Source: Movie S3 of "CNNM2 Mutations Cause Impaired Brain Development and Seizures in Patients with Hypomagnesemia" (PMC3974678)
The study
The authors look for CNNM2 mutations in patients with low serum magnesium, seizures and intellectual disability, and test the gene's function in cultured cells and in zebrafish, which have two copies, cnnm2a and cnnm2b.

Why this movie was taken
It is the representative recording of one condition in a set of three for cnnm2a (control morpholino, cnnm2a morpholino, and this one). Zebrafish embryos at 25 hours post-fertilization were injected at the one- to two-cell stage with 2 ng of a morpholino designed to block cnnm2a translation, together with 50 pg of mouse Cnnm2 cRNA carrying the patient mutation p.Glu357Lys. It is a plain stereomicroscope view with no fluorescent marker: one panel, seven embryos in view in the first and last frames. In the assay, complete body contractions per embryo were counted over 30 s; the movie's frame interval and scale are not stated, and no clock or scale bar is visible.

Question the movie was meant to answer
How often do embryos given this morpholino and mutant cRNA make spontaneous whole-body contractions?

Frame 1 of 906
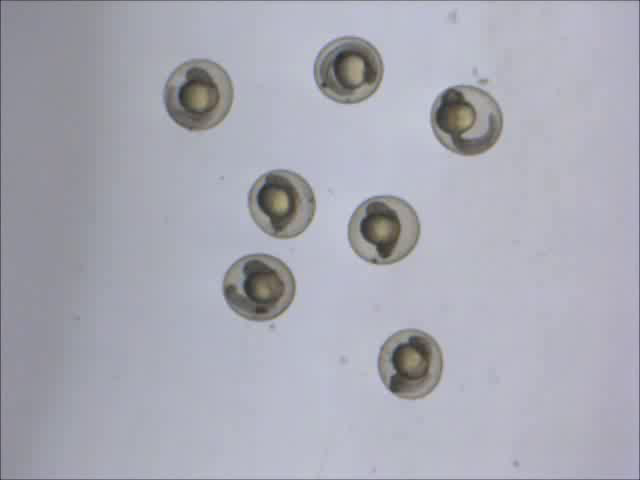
Seven zebrafish embryos, each folded around its yolk inside a transparent chorion, have a spinal motor system that is just beginning to drive movement. In zebrafish at about this age, spinal interneurons and motoneurons, largely coupled through gap junctions, generate rhythmic depolarizations without needing input from the brain. The motoneurons excite trunk muscle through acetylcholine, and the body coils. In wild type this coiling peaks near 19 hours and wanes by about 27, so at 25 hours only occasional contractions are expected.

CNNM2 is a membrane protein implicated in magnesium handling. Because extracellular magnesium restrains excitability by screening membrane charge and blocking NMDA receptors, losing cnnm2a could plausibly alter the contraction rate, though it could also act through brain or muscle development. Here the morpholino should block the embryo's own cnnm2a, while the mouse p.Glu357Lys cRNA tests whether mutant protein can substitute. The comparison with control and morphant embryos decides that.

For now, all seven have a distinct head and trunk around an intact-looking yolk, so axis formation has proceeded. In some, the tail has extended off the yolk and curves along the chorion; in others it is foreshortened. One still frame cannot separate resting curvature from a coil, so activity remains unknown.

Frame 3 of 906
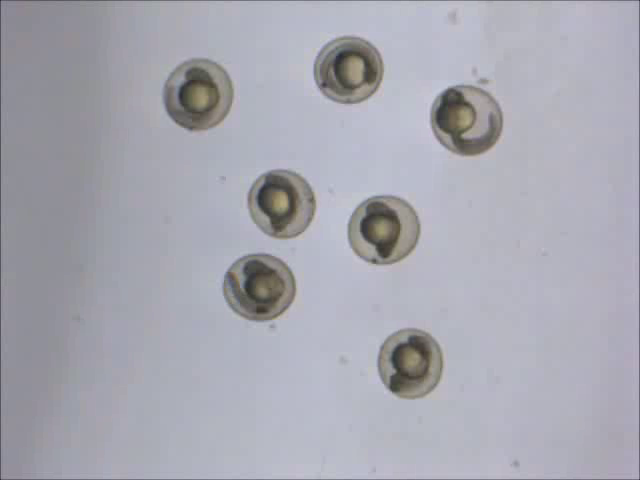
One embryo is already moving its tail, so at least in this animal the spinal cord can drive trunk muscle despite the morpholino and mutant cRNA. It is the embryo on the edge of the central group whose tail lies free of the yolk. Its tail was short and blunt-tipped and now reaches farther along the chorion as a longer, narrower band, while its head and yolk stay nearly in place. A change within two frames is far too quick for growth. It probably reflects a burst of motoneuron firing that shortened muscle on one side of the body, or the relaxation after it. If it is relaxation, the blunt tail seen first was a bend in progress, not a resting posture.

This is a piece of a movement, not yet a complete contraction for the count. The other six embryos hold their postures, consistent with each spinal circuit firing independently and pausing between bursts. Two frames are too few to call them inactive.

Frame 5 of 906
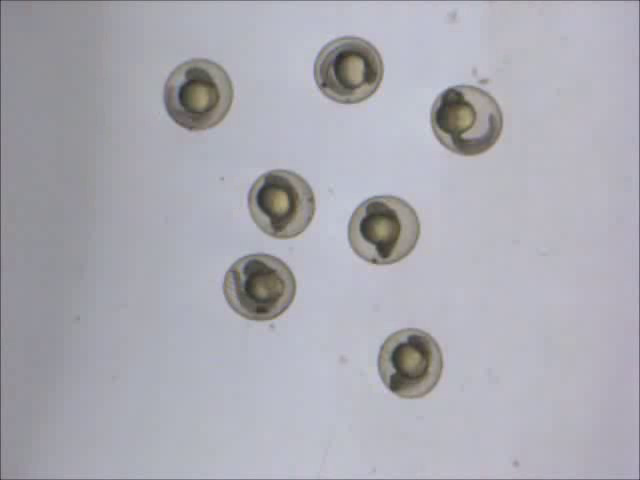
The same embryo is still moving: its tail has come off the chorion wall and swung inward toward its own head and yolk, leaving a clear gap where the tail had been pressed. Most of this swing is complete by frame 4, with little further change by frame 5, while the head and yolk stay almost in place. Trunk muscle on the side facing the yolk is probably shortening under a burst of motoneuron firing and tightening the body's curve. Passive recoil after a bend the other way could look similar, and the narrower tail may partly reflect rolling. Even so, a movement continuing in a new direction makes a simple return to rest, one option in my last note, less complete an explanation.

The bend remains confined to the tail, so I would not yet score it as a whole-body contraction. The other six embryos keep their postures, so there is still no sign of synchronized activity across the group.

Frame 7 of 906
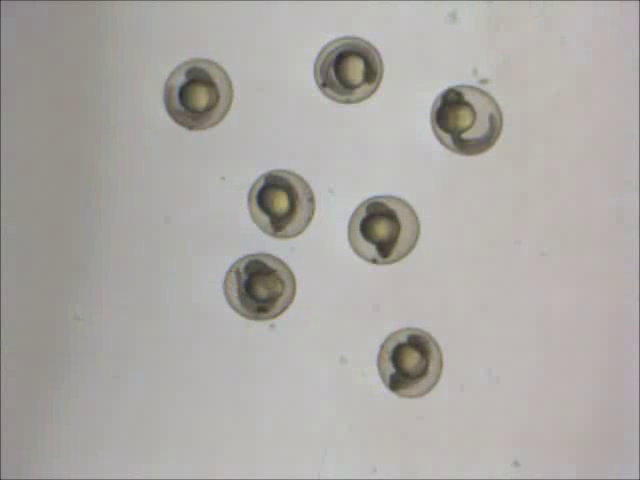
The moving embryo has reached the slow phase of its bend. Its tail stays off the chorion wall and curved toward its own head and yolk, perhaps slightly closer and narrower than before, though that difference is near the limit of what can be resolved. The fast swing is over and the tail has not yet sprung back, so trunk muscle on the inner side is probably still holding tension near the peak of the coil. A tail that had simply settled into a new resting position would look the same; a later return to the wall would favor a held contraction. The head and yolk have not been pulled around, so this remains a tail bend rather than a clear whole-body contraction.

The other six embryos keep their postures. If the recording spans roughly the 30 s counting window, seven frames are only a fraction of a second, so their stillness says little about contraction rate.

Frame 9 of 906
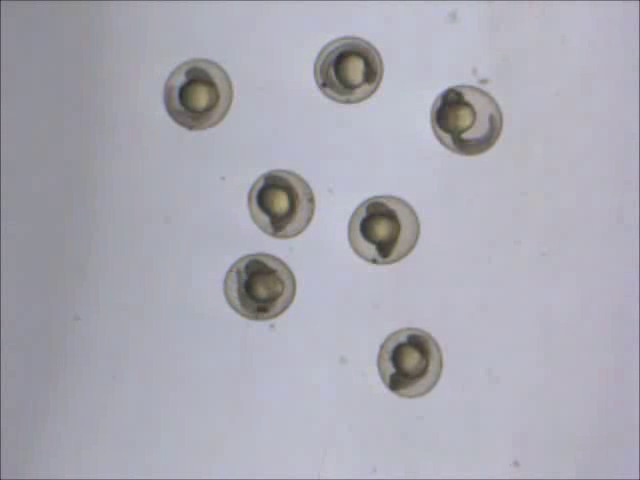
The tail that swung off the chorion wall stays curved toward its embryo's head and yolk, with no clear further bending or return, so this interval adds a pause rather than a new contraction. Trunk muscle on the inner side may still be under tension from the motoneuron burst, or the muscle may already have relaxed with the tail settled in a new position. If the movie runs at about 30 frames per second, as a 30 s recording would imply, the hold since frame 5 has lasted little more than a tenth of a second. Slow coils in zebrafish of about this age can last longer than that, so the lack of recoil does not yet favor either explanation.

The other six embryos also keep their head, trunk and tail positions, with no sign of a burst in their spinal circuits. The overall tint shift includes the empty background, so it reflects the camera, not a change in the tissue.

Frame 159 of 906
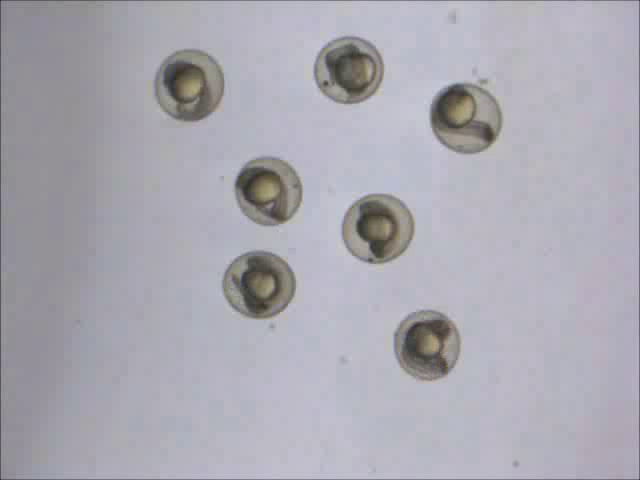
The spinal motor circuits of all seven embryos have now fired, so the stillness of six of them in the first frames reflected too short a sample. The debris-side embryo makes the clearest whole-body contraction: from about frame 11 to 27 it folds head, trunk and tail tightly around the yolk, then unrolls by about frame 45 into a different resting posture. The dark-speck embryo moves three times, at about frames 11, 77 and 143. The corner embryo and the one above the lowest each make two bouts. The middle embryo makes only one small, brief shift, at about frames 69–77.

In the final frames the lower outlying embryo starts a fast coil, bringing head and tail round on the same side of the yolk, while the lowest embryo of the cluster lifts its tail off the chorion wall and swings it inward. It had made an earlier bend at about frames 73–85.

Three chorions have shifted by roughly a fifth to two fifths of their diameter, two one way and one another, while debris stayed put. Contractions pushing on the chorion are therefore a likelier cause than a common flow. The mutant cRNA accompanies vigorous, repeated movement; whether the rate is raised needs the control embryos.

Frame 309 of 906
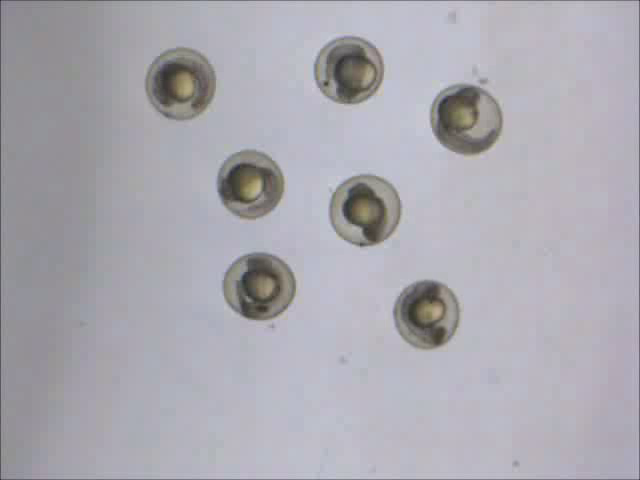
Every embryo's spinal circuit has fired again, about ten bouts across the group since the previous view. The middle embryo makes its first strong contraction: it coils at about frames 183–191 and swings back the other way at about 203–213. Such a pair, in opposite directions, resembles the double coils that appear in zebrafish near 24 hours and, unlike single coils, need glutamatergic transmission (PMC8492062). The debris-side embryo turns its head and yolk through a coil at about frames 249–277, which brings its tail from across the open space to the chorion wall. The embryo with the dark speck contracts twice, at about frames 219 and 283, although its net change looks modest, so end postures understate activity.

Four chorions have shifted, mostly in one general direction, but debris and the other three chorions stayed put. The middle embryo's chorion drifted about eight times faster after its contraction than before, so its displacement was probably set off by its own coil. Two of the other drifts are not tied so tightly to single bouts, and a weak flow could add to those.

In the last nine frames no embryo makes a clear coil, as expected if brief bursts are separated by rests. Trunk muscle still responds repeatedly in all seven.

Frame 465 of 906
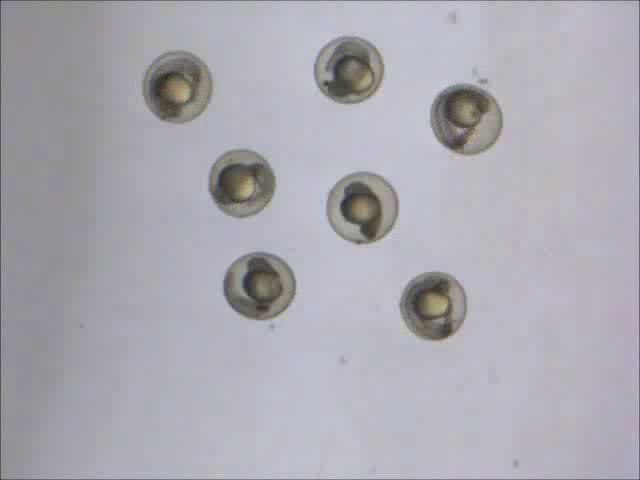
The spinal motor circuits are still driving trunk muscle in six of the seven embryos, again in about ten bouts. The debris-side embryo coils at about frames 433–445, turning its head and yolk inside an unmoved chorion. In the last frames its foreshortened tail lengthens away from the yolk into a narrow band, which fits the unrolling that follows that coil better than a new bend the other way.

The dark-speck embryo, the corner embryo, the lowest embryo and the one above it each fire twice, and the lower outlying embryo once, at about frame 413. The corner embryo's yolk now lies off-center after its two bouts. The moving chorions take diverging directions while debris and three chorions stay put, which favors embryos pushing on their chorions over a common flow.

The middle embryo truly rested: no movement rises above background in it at any point in this interval, so it did not coil and return unseen. The bouts of different embryos start at different times or coincide no more than chance would give, consistent with independent spinal circuits. Activity is therefore very uneven, with some embryos firing every two to three seconds, if the clip lasts about 30 s, while one stays silent.

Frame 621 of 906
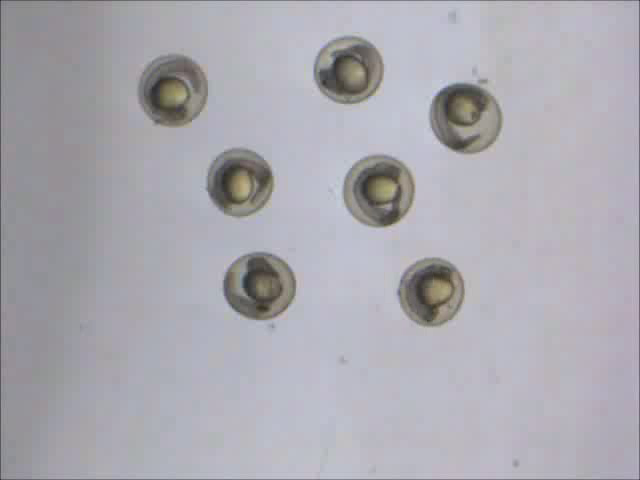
The middle embryo's spinal circuit has ended its long rest with a strong paired contraction, coiling at about frames 513–519 and moving again at about 529–533. This turns its yolk broadly into view, with head and tail on the same side, and its chorion then drifts well away. The lower outlying embryo contracts at about frames 505 and 601 and has also reoriented. The corner embryo's chorion drifted opposite to the middle one's while debris stayed put, which again favors trunk contractions over a common flow.

The debris-side embryo fires no new bout here. Its tail now lies as a narrow band near the chorion wall because the body finished unrolling just after the previous view, so this is the relaxation of the earlier coil.

The lowest embryo of the cluster looks almost unchanged, yet it bent its tail at about frames 497–523, held a different posture with its body rolled, and returned at about frame 567. It was active and came back to the same posture, so matching end postures cannot be read as rest.

In the last nine frames no new coil begins; the outlying embryo is settling after its bout at frame 601. Activity persists in six embryos, at about ten bouts in this interval.

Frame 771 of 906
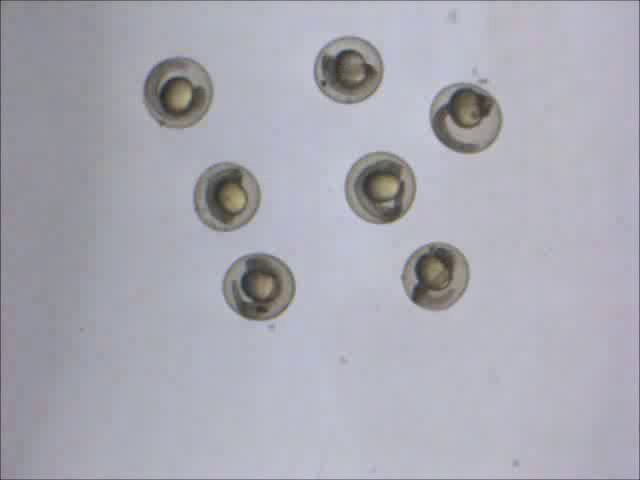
The spinal motor circuits remain active late in the recording, with about ten bouts in six embryos. The lowest embryo of the cluster bends its tail at about frame 637 and returns, then makes a pair of movements at about frames 701–723. The second leaves its tail as a separate narrow band curved inward from the chorion wall and its yolk showing more brightly, so the body has probably rolled as well as bent, with little displacement of the head.

The debris-side embryo coils at about frames 669–695 and relaxes with its tail along the chorion wall. Its tail passes close to the yolk during the coil, so this was a full movement even though the end posture resembles the starting one. The embryo above the lowest contracts at about frames 633–663 and again at 755, and the lower outlying embryo at about 740; their chorions moved in nearly opposite directions while the debris stayed put. The corner embryo and the one with the dark speck each fire twice, the latter inside an unmoved chorion.

The middle embryo makes no movement above background throughout, so it is resting rather than coiling between views. No new coil begins in the last few frames. Motor output persists, but its rate differs widely from embryo to embryo.

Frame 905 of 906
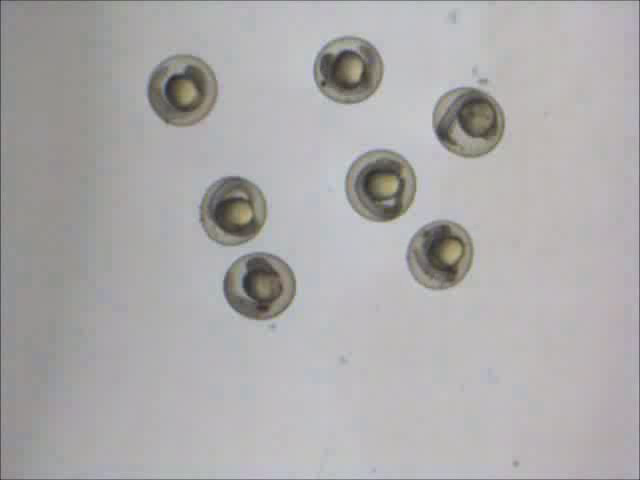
The spinal motor circuits keep driving trunk muscle to the end, with about eleven bouts since the previous view. The debris-side embryo makes its strongest contraction at about frames 811–817: head, trunk and tail wind around the yolk within a few frames, then unroll slowly into a reversed posture with the tail as a straight band. Its chorion, nearly fixed until then, shifts slightly afterward.

The corner embryo, the lowest embryo and the one above it each fire twice. The lowest ends in the posture it has returned to repeatedly. The embryo above it and the lower outlying embryo moved their chorions in opposite directions, again favoring trunk contractions over a common flow.

The lower outlying embryo coils fast at about frames 891–897, turning head and yolk together. In the final frames its tail separates from the yolk as a band, which is the relaxation of that coil. The dark-speck embryo is just starting another movement at frames 903–905.

The middle embryo has shown no contraction since about frame 539, so its unchanged posture is a rest. Morpholino plus mutant cRNA thus leaves the coiling machinery working, and six of the seven embryos were still firing when the recording stopped. What the mutant cRNA did to the rate has to be judged against the other conditions.

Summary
In zebrafish of this age, spinal circuits generate bursts of motoneuron firing that coil the body, separated by rests. At first only the lowest embryo of the cluster moved, swinging its tail inward and back over about frames 1–25. From frame 11 the others joined, and all seven had moved by frame 77. Activity then stayed steady, at about ten bouts in each stretch of roughly 150 frames, so circuits and muscle kept working despite the morpholino and mutant cRNA.

The middle embryo was the quiet exception: a small shift at frames 69–77, then strong paired contractions at about 183–213 and 513–533, with true rests between and after. Its chorion drifted for roughly 100 frames after each strong event. Bout timing across embryos coincided no more than expected by chance, consistent with independent spinal circuits.

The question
Yes, as a bout count. Scoring frame-to-frame movement inside each chorion gives about 12, 13, 5, 10, 3, 13 and 9 bouts in 906 frames (corner, dark-speck, debris-side, above-lowest, middle, lowest and outlying embryo), a mean near 9. If the clip lasts about 30 s, that is about 9 per 30 s. Paired coils count once, and some bouts are tail bends, so the paper's whole-body count could differ.

The same scoring gives 0–3 bouts per embryo (mean about 1) in the matching control-morpholino clip and 2–6 (mean about 4) in the cnnm2a-morpholino clip, each about as many frames long. Increased contractions after cnnm2 knockdown have been reported (PMC7492806). In this clip p.Glu357Lys therefore does not bring activity back to control: it looks like failed rescue. These are single representative clips, and the effect of wild-type cRNA is not shown.

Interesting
First, embryos with mutant cRNA moved about twice as often as those with morpholino alone, and the cnnm2b clips point the same way. Heterozygous p.Glu357Lys causes dominant disease (PMC8481361), so the mutant protein might interfere with remaining normal protein. Slightly younger or delayed embryos would also coil more, since coiling peaks near 20 hours (PMC8492062). The difference between clips is clear, the cause a guess. Inject mutant and wild-type cRNA without morpholino, in stage-matched embryos.

Second, the lowest embryo fired almost like a clock, about every 71 frames with under 10% variation, while the dark-speck embryo switched between resting postures and from about frame 283 alternated long and short rests. Left and right pacemakers of unequal strength could produce that alternation. The timing is clear; the side of each coil is not resolved. Dechorionate and image calcium on both sides of the spinal cord.

Third, the middle and corner embryos often made two movements 10–30 frames apart, whereas the dark-speck and outlying embryos made mostly single ones. Double coils appear near 24 hours and need glutamate (PMC8492062), so the embryos may differ in circuit maturity, or in magnesium's restraint on glutamate receptors. Moderate confidence in the pairs, low in the cause. Stage each embryo, then test glutamate blockers and bath magnesium.

